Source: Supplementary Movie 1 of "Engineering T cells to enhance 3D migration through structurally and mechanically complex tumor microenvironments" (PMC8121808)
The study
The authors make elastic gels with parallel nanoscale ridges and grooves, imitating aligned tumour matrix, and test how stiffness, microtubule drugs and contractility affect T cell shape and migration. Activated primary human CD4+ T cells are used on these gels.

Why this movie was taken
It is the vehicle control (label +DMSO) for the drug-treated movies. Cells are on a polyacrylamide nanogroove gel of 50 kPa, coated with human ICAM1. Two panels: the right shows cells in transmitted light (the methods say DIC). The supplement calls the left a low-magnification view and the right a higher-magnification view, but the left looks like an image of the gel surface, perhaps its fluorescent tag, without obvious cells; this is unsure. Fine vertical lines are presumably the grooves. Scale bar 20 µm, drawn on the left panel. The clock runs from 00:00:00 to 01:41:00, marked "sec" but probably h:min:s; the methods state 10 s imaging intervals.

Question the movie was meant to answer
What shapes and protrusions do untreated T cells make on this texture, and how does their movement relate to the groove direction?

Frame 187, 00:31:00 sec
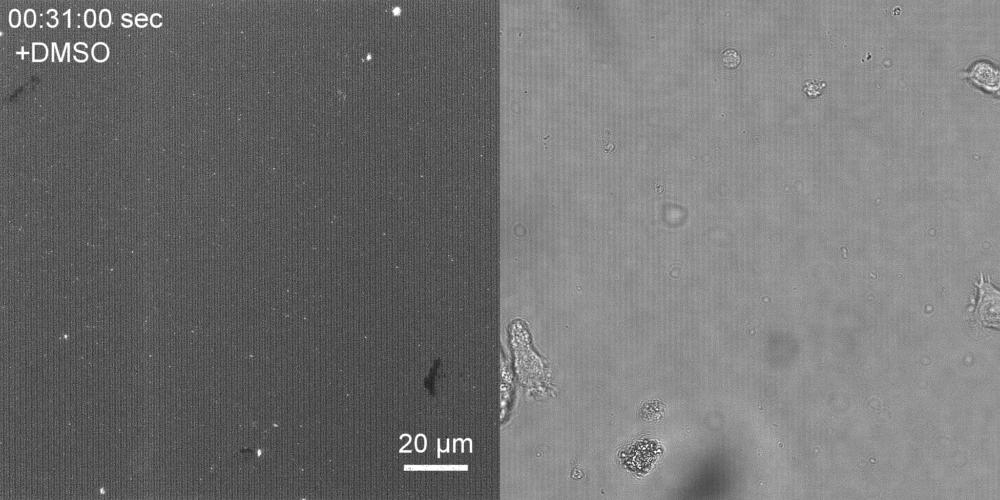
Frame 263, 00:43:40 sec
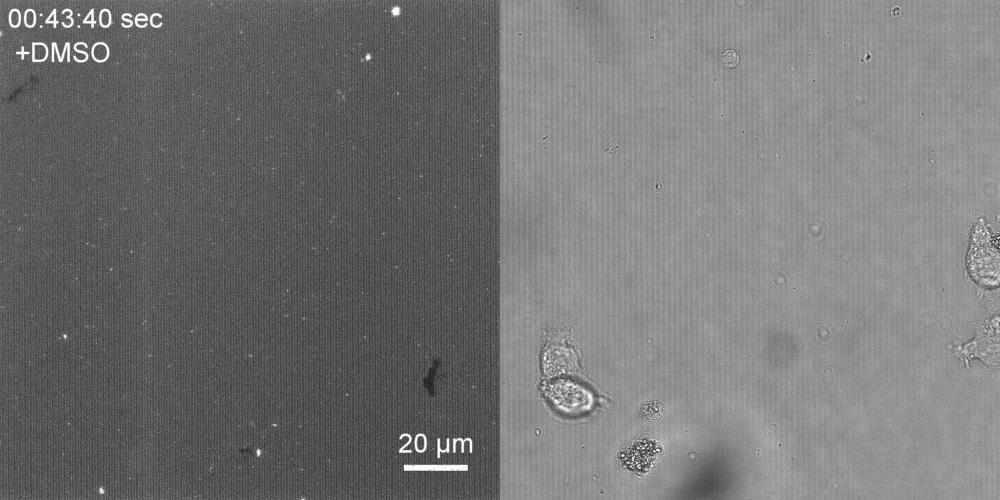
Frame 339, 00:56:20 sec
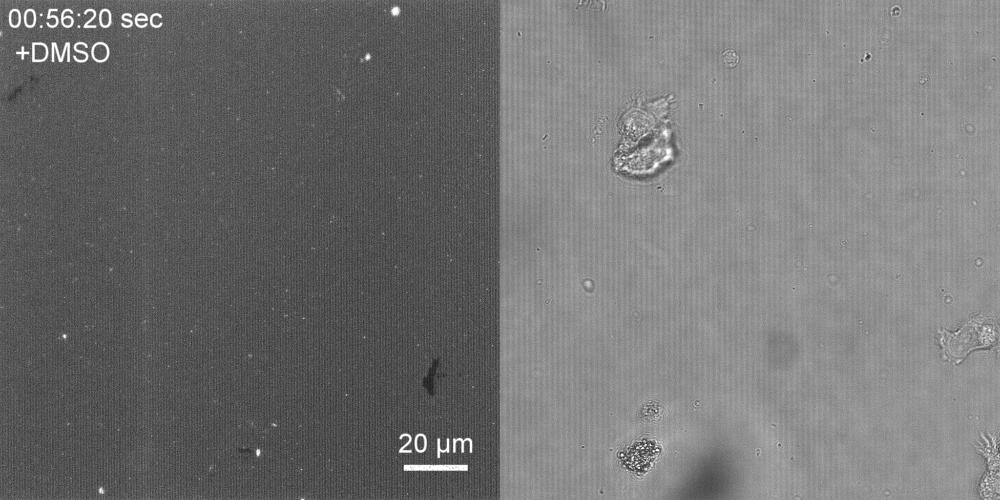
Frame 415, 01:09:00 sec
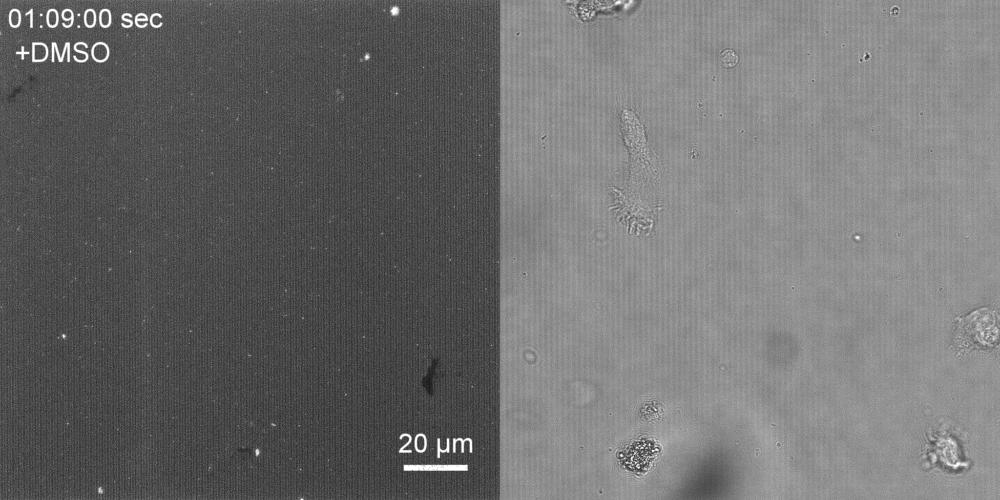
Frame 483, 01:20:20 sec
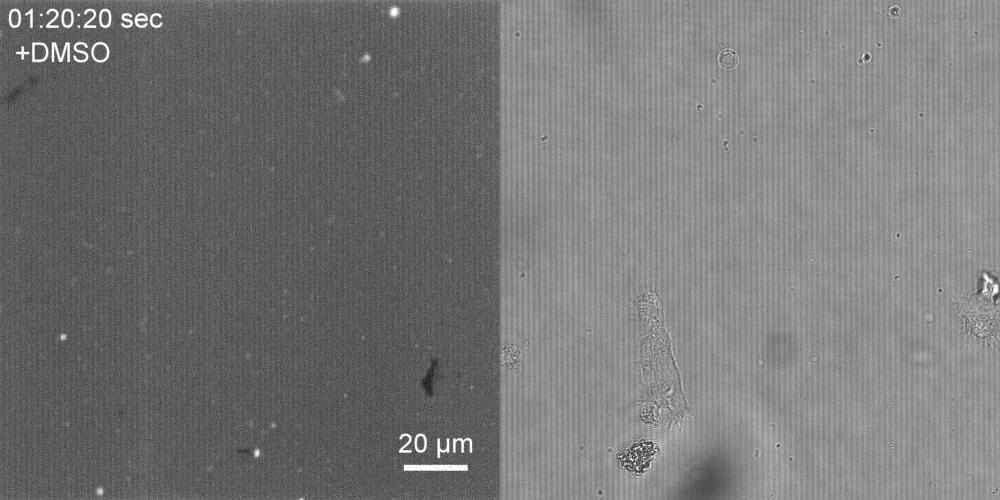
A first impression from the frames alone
Two T cells stay joined at their rears by a hinge-like contact while their fronts point different ways. Frames: from about 00:49 to 01:06 the two cells form an L or V. The join stays near the same end of the thick cell. The leader's rear narrows to a neck there, while the thick cell's free tip points obliquely or across the grooves. The join persists while the pair bunches, stretches, stalls and moves on. The notes call this contact or mutual pulling and do not explain why the join stays at one point. Established: activated T cells divide, and uropods can be adhesive. Inference: the pair may be coupled rear to rear, either by uropod adhesion or by a persistent cytokinetic bridge between sister cells. A fixed hinge would let the stronger front tow the other cell sideways, so pair motion would not report single-cell guidance. Division was not seen, and the overlap with the third cell makes identities less certain late on.

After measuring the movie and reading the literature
Two T cells joined tail to tail, one towing
In one pair of crawling T cells, the two stay joined at their tails for about 28 minutes while the flat one leads along the grooves and the other is carried along sideways; T cell tails are already known to hold other T cells this way.

What cannot be tested comes first: these label-free movies carry no uropod, adhesion or midbody marker, and the pair forms off-screen. The geometry is seen; the cause is inferred.

Activated human CD4 T cells crawl on a ridged gel with a flat front and a narrow, granular rear, the uropod. In one pair, one cell is flat and leads along the grooves. The other is thick, lies almost across them, and is fixed by one end to the leader's rear.

The first reader's description holds for this pair (1 of 1 measured), and the join lasts longer than stated: frame 243-251 to 411, about 28 min, when the pair leaves still joined. In 28 hand-marked frames the join sits at 0.13 of the thick cell's length from its rear tip (SD 0.05), within reading error, so shifts of about 2 µm would be missed. The angle between the cells ranges from 36 to 136 degrees. Over frames 299-361 the thick cell's rear moves along the leader's axis (mean cosine 0.91) more than its own (0.34), at 6.7 µm/min along the grooves. That fits towing; force was not measured, and 0.34 allows some contribution by the partner. In bunched frames point and broad contact cannot be told apart.

Uropod adhesion is the likelier cause. The fronts are free and the granular rears meet. A third cell enters from above, overlaps the pair, ends with its tapered rear at the same point and pulls free at 399-401; the source paper labels that end the uropod. Its identity through the overlap is inferred. Another cell carries debris on its rear, and a control cell in Movie 2 holds a round body there.

Against a general rule, other contacts are brief: on the right of this movie, in Movie 2 and in Movie 3. Clear towed pairs appear in 0 of 3 other movies. An earlier pair here is also joined at the rears; its strand stretches, beads and breaks, which fits a division bridge or a pulled membrane tether. No division is seen.

The paper does not discuss joined cells in the parts checked. Cells were tracked manually one at a time; whether carried cells were included is unknown.

The biology is largely known: human T cell uropods hold other T cells for over 20 min during migration, in HIV Gag-expressing cells. What is added is one well-resolved rear-to-rear hinge with towing, a good illustration and a tracking caution, and not a new mechanism.

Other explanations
Leftover cytokinetic bridge between sisters (about 15%). For: activated, expanding cells; a persistent point join; the first pair's strand (frames 1-61) stretches, beads and breaks at about 61-63. Against: no division or midbody seen; a neck several µm wide in the main pair; a third cell apparently joins at the same point (1 case, identity inferred). A pulled membrane tether also beads. Untestable here.
Debris or extracellular strand gluing the rears (about 6%). No discrete particle is visible at the join, but not excluded.
Chance overlap or loose contact, with the partner crawling alongside (about 4%). For: positive own-axis cosine 0.34; brief contacts elsewhere. Against: 28 min, about 99 µm, constant join position.
Imaging artefact: excluded by still landmarks and no repeated frames.

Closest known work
Nearest: PMC2965768 (opened at keyword passages). Primary human T cells keep contact with other T cells through the uropod for over 20 min while moving; most new contacts (74 polarized cells counted) form at the uropod, about 25% of the surface. It states that uropods of uninfected T cells also mediate contacts. Same: long-lived moving uropod contact. Differs: HIV Gag-expressing cells and labelled uropods; rear-to-rear geometry, hinge angle and towing were not in the passages read. Left as new: those descriptive details, in one pair.
PMC2276041 (opened at keyword passages): review; uropod membrane is rich in adhesion receptors and polarity serves cell-cell interaction, citing del Pozo. No towed pair in the passages read.
PMC6143661 (abstract opening only): activated T cells aggregate through LFA-1 and ICAM-1; mouse tumours, not uropod pairs.
PMC2808253 (abstract opening only): microtubules stabilise the uropod; no pairs mentioned there.

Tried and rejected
Automatic segmentation merged leader and partner, so its contact positions were discarded. Hand landmarks replaced it, with a 5 px jitter test; the jitter exceeds the measured scatter, so small slides are not ruled out. The pair's origin could not be traced: it comes in from the left edge at about 235-243. Searches for sister-cell bridges or homotypic T cell pairs found no motile T cell precedent beyond uropod papers. Drug comparison not attempted: too few pairs.

